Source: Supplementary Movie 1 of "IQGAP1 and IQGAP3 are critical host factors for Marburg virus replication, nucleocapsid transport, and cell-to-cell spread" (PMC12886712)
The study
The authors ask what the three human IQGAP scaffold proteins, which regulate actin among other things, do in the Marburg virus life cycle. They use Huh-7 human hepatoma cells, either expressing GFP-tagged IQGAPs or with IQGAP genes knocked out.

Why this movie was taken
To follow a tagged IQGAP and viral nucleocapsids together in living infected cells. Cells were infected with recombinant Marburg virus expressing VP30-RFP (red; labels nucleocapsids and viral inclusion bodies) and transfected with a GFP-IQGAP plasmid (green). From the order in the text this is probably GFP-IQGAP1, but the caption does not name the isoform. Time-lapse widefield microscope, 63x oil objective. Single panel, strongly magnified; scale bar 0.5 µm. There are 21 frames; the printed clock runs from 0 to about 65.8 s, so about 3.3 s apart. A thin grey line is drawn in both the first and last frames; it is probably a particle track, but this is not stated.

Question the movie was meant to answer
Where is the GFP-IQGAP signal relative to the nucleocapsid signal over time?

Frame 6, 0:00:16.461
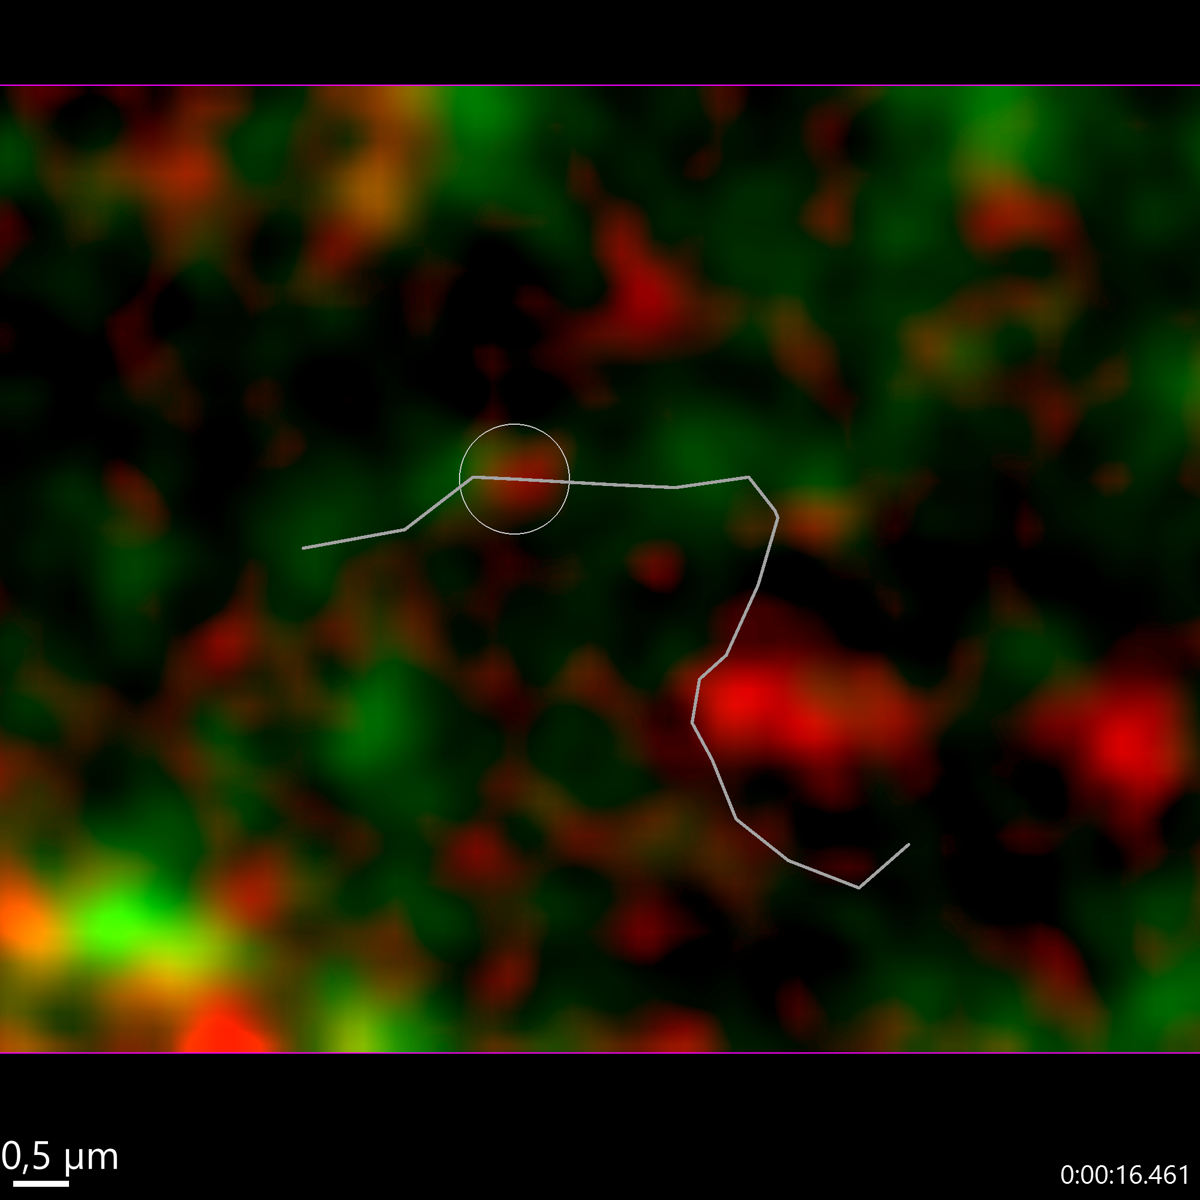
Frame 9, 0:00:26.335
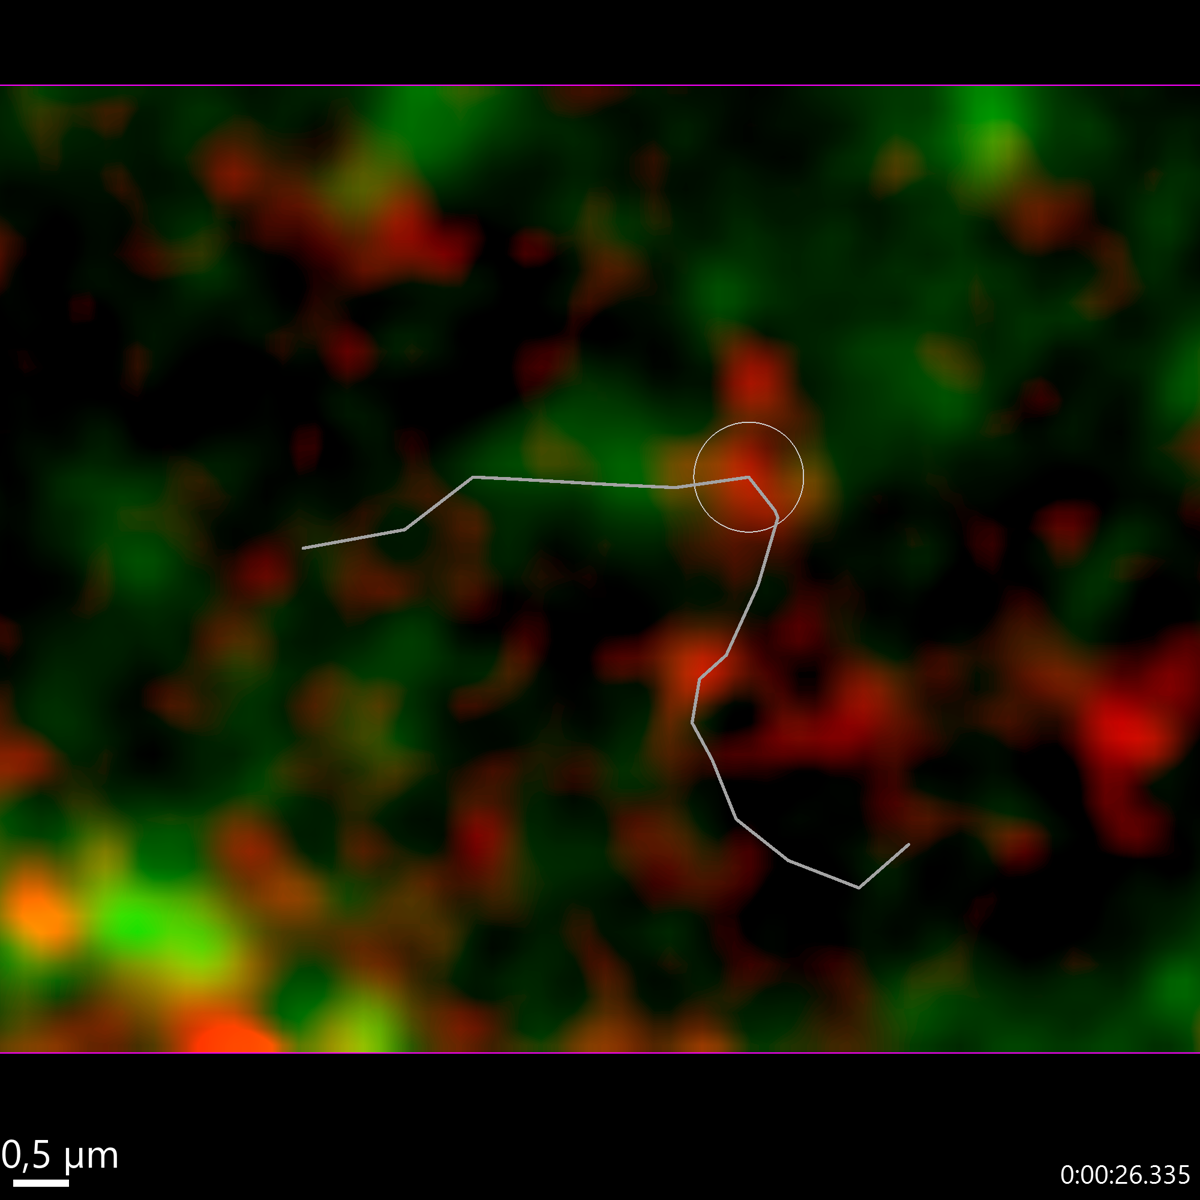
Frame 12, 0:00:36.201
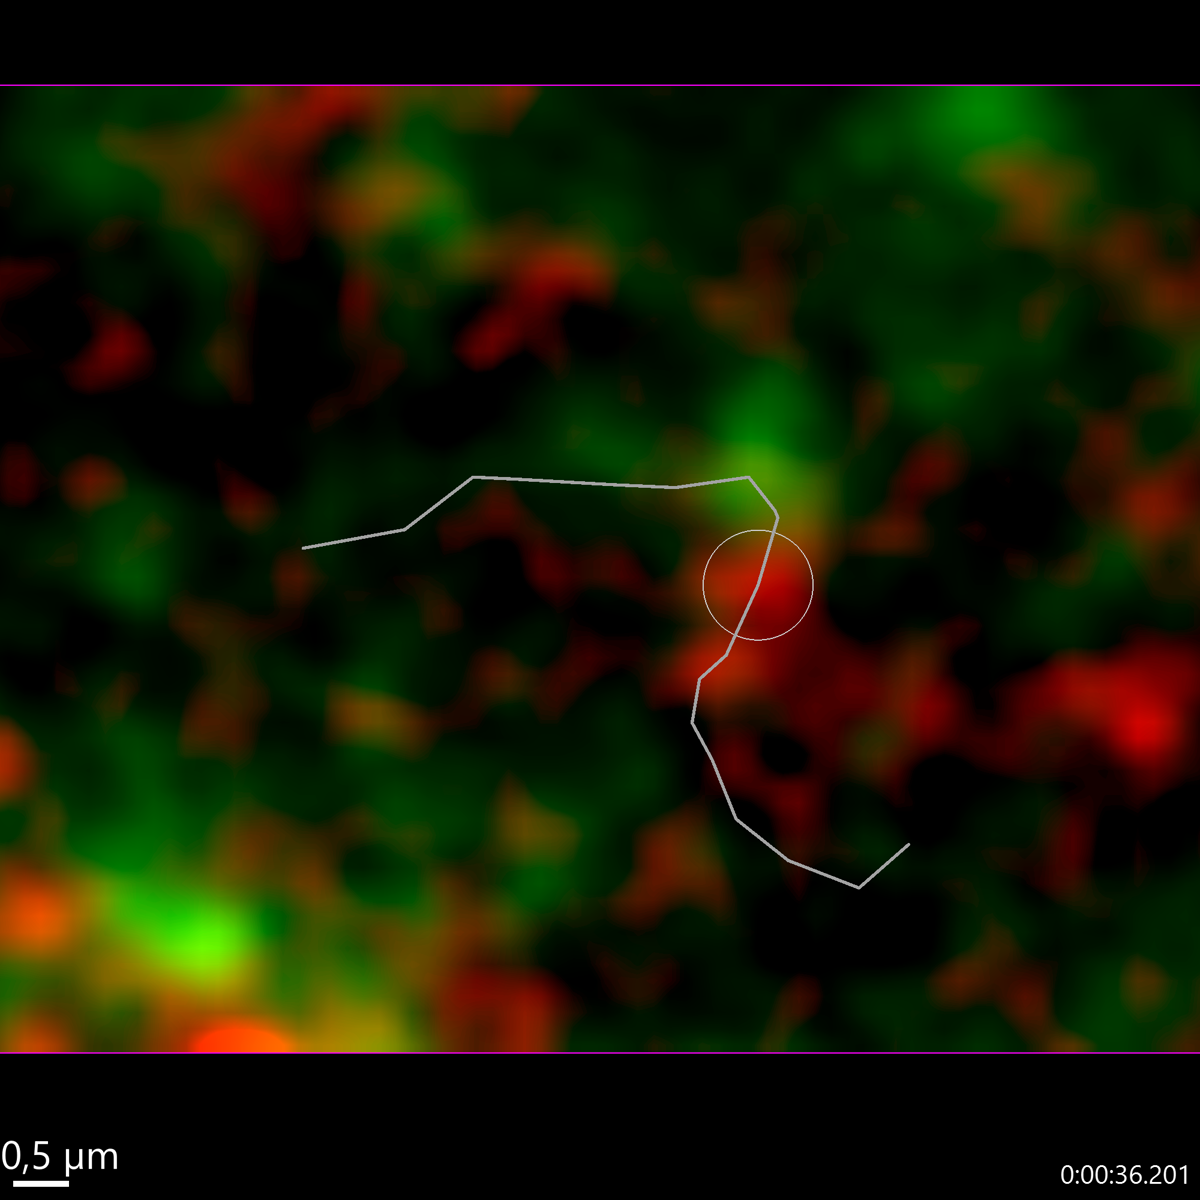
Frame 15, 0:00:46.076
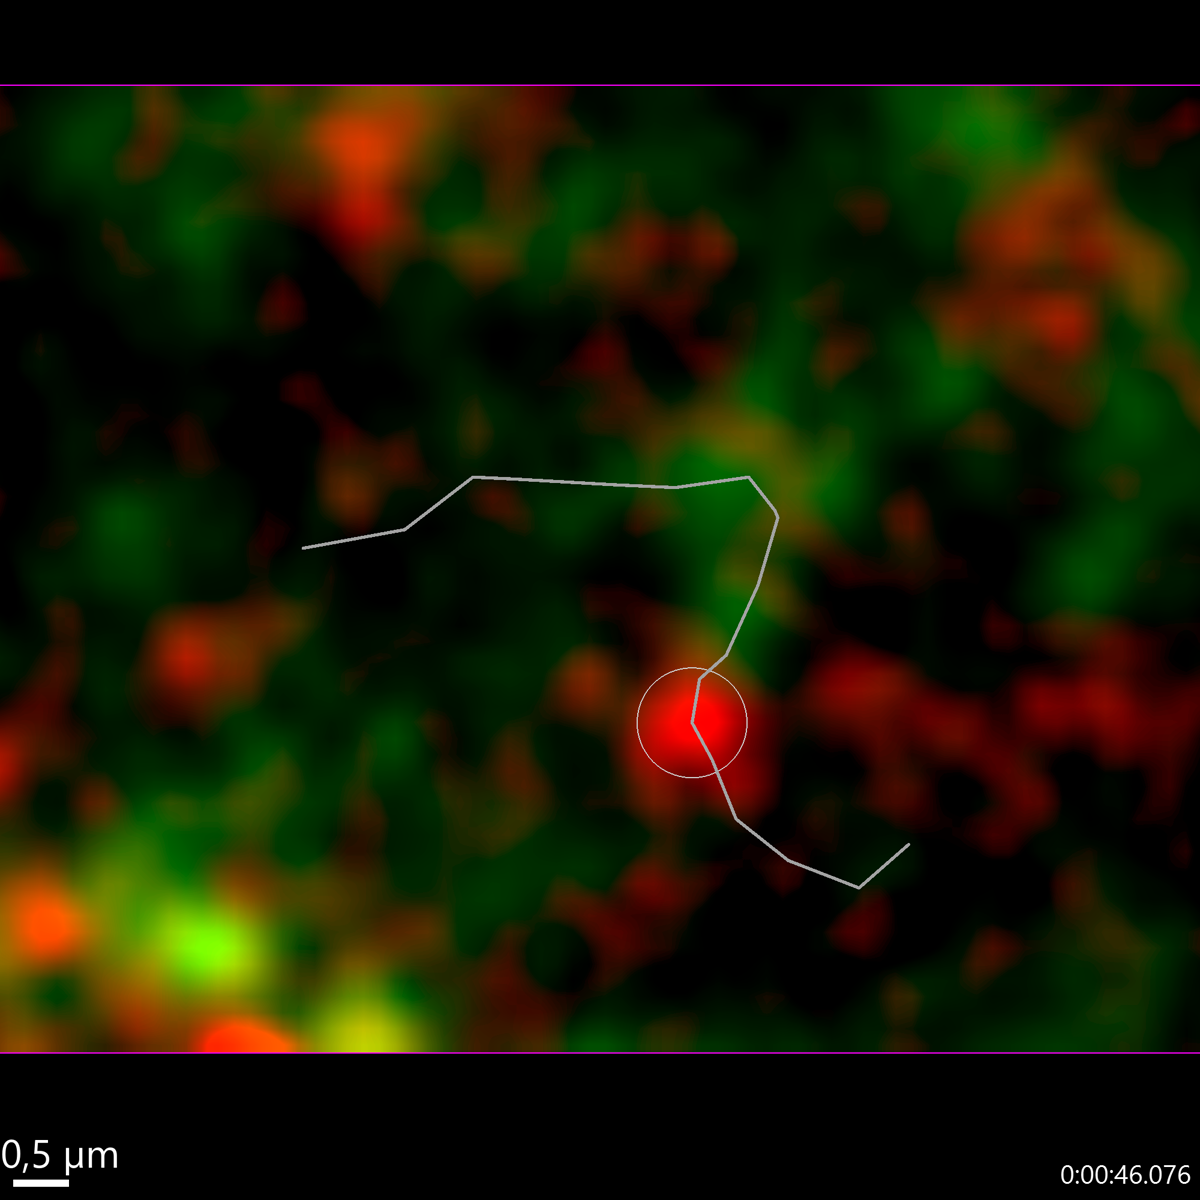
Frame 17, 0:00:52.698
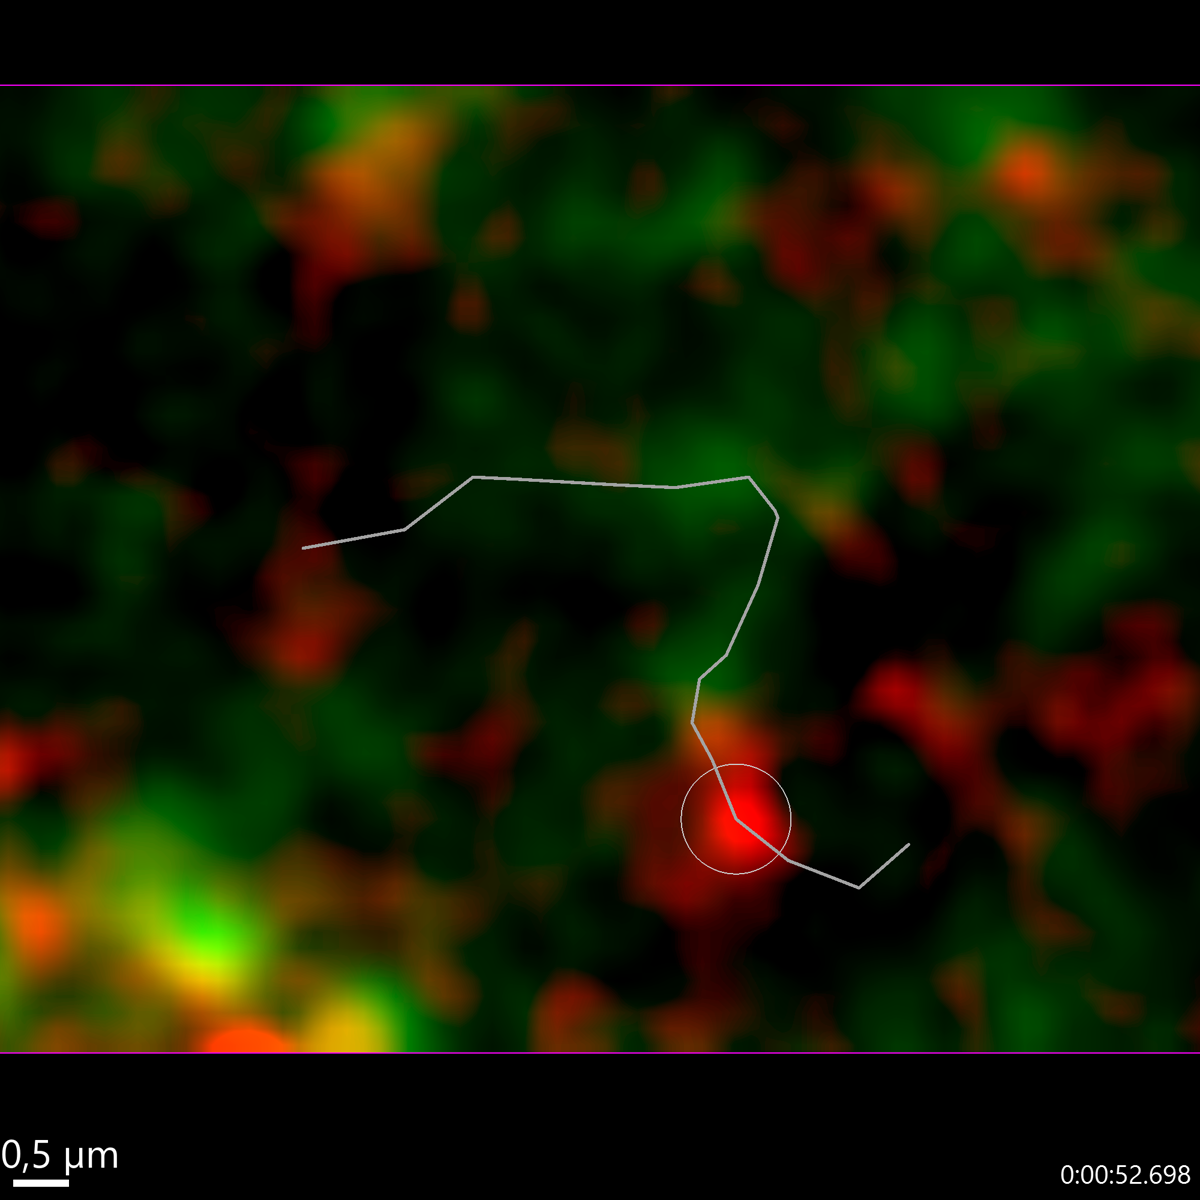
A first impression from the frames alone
The right-angle turn may be two nucleocapsids crossing or exchanging identity, not one changing direction. Seen: the second VP30 body curves toward the turn and comes within about 1 µm of the tracked one by frame 9. It cannot be separated in frames 10-11, while VP30 at the pause brightens. The body that leaves in frames 12-13 heads roughly the way the second body was already going. The strongest GFP-IQGAP in frames 12-13 also extends back toward the second body's route. Weak VP30 is seen beside the turn in several later frames (15, 16, 18), as if something stayed behind. Inference: the first body may have stalled there while the second went on, so pause, turn and scaffold surge would not belong to one particle. If so, the second body gained a scaffold trail only after the meeting, since its earlier wake was at background level. Alternatives are a true turn, or both bodies leaving together.

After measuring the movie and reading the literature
Two virus cores meet at a sharp turn
In one event in one movie, a second moving Marburg virus core runs into the tracked core just where the path bends, so the movie cannot tell which core leaves; nothing visible is left at the bend and the leaving spot is about as bright as both together, but its parting was not seen and a change of focus is not excluded.

What could not be shown comes first. No doublet is resolved after the meeting, no partner is seen leaving it, and the movie holds clipped display values without depth. Everything below is one event in one movie.

The tracked Marburg nucleocapsid travels right, almost stops, and bends sharply downward. A second moving VP30 body does arrive there. It advances for six frames from the upper cluster and closes from 3.0 to 0.86 µm. Shuffled frames gave such a chain at the turn in 0 of 1000 and, with looser limits, 0 of 500 trials. Two peaks in frames 8-9 become one in frames 10-11. Identity is therefore lost at this point of the printed track, and that part of the reader's claim stands.

The reader's preferred version, that the first body stalled while the second went on, is weaker. No body above background remains at the turn in frames 13-18. The outgoing heading differs by tens of degrees from the second body's. The outgoing spot measures 175, against 85 and 103 for the two bodies, and falls to 94 at frame 18. That sum fits both leaving together, which I rank first at about 38%.

Several measurements go against that ranking. The outgoing spot is broader than the first body was but overlaps the second body's size alone, which allows a swap. Single bodies in Movies 2 and 3 vary about twofold too, which allows a focus change, although refocusing should narrow a spot rather than broaden it. At frame 18 the nearby spots do not continue as a departing partner. A third VP30 spot that the reader missed sits on the exit path and adds light in frames 13-14.

The GFP-IQGAP rise in frames 12-13 carries signal on both incoming routes. A tail piling up during a pause would look the same, and actin pulses that appear to go with direction changes are reported for Ebola nucleocapsid-like structures (PMC7407605). No role for IQGAP in the meeting was tested.

Elsewhere, 1 of 4 movies opened contains a meeting: Movie 4, where brightness suggests the bright body truly turned. Movies 2 and 3 gave no approach event in the same search. Joint departure was seen in 0 of 4.

The source passages read use Movie 1 to show IQGAP behind moving nucleocapsids, which this does not challenge. The modest result is a tracking caution: at this one turn, pause, bend and brightening should not be assigned to a single particle without faster or three-dimensional raw data.

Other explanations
1. One body truly turns and the second fades or leaves focus (about 25%). For: brightness swings in Movies 2 and 3; Movie 4 suggests a true turn beside another nucleocapsid; actin pulses appear to correlate with direction changes in Ebola nucleocapsid-like structures; in f19-20 the body is again as small and dim as the first one. Against: refocusing should sharpen a spot, yet this one is broader as well as brighter than before; the step falls on the meeting.
2. Swap, the reader's main inference (about 18%). For: outgoing size overlaps the second body's; heading change is smaller; GFP lies on its route. Against: no stalled body in f13-18; outgoing is 1.7 times brighter than the second body. Needs the first body to leave focus.
3. The third spot at (700,672) is part or all of the outgoing object (about 14%). For: on the path; its place reads 22 in f17. Against: brightening already present in f10-11, about 1.6 µm away; a spot is back at (699,688) in f18.
4. Noise or linking artefact (about 5%): 0 of 1000 and 0 of 500 shuffles.
The GFP surge does not choose between these: both incoming arms carry signal, as a tail piled up during a pause would also give (inference).

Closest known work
Nearest: PMC7407605 (passages read): in Ebola nucleocapsid-like structures actin pulses appear to correlate with changes in direction. Same: a turn with a local rise of tail material. Differs: actin not IQGAP, virus, and no second particle in the passages read. Left as new: one resolved approach of a second Marburg nucleocapsid to the turn.
PMC4199773 (passages read): IQGAP1-YFP in comet tails behind Marburg nucleocapsids; no meeting in the passages read.
PMC6923871 (passages read): movement direction varies, cause unclear; mean 167 nm/s, range 10-500, covering the speeds here.
PMC3891563 (passages read): baculovirus comet model, filament nucleation to correct sharp turns; single particles.
PMC9333320, PMC12428937, PMC12607913, passages read: nothing on two nucleocapsids travelling together. Not opened: PMC7326962. The original Marburg live-imaging paper was not found in the searches.

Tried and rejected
- Body left at the turn: not above background.
- Random second track: rejected by two shuffling tests.
- Brightness as proof of two bodies: six-frame swings in Movies 2 and 3 are similar; the same step fit gives R2 0.74 and 0.53 there, 0.85 here. One fixed bright spot, partly saturated, has CV 0.07, against a movie-wide change.
- Width as proof of a doublet: fails, overlaps the second body alone.
- Departing partner at f18: none followed.
- GFP arm direction: not discriminating.
- Turn base rate in Movie 6: 20 of 173, but dense nearest-neighbour linking has unknown error.
- Hough circle finding failed; ring matching replaced it.

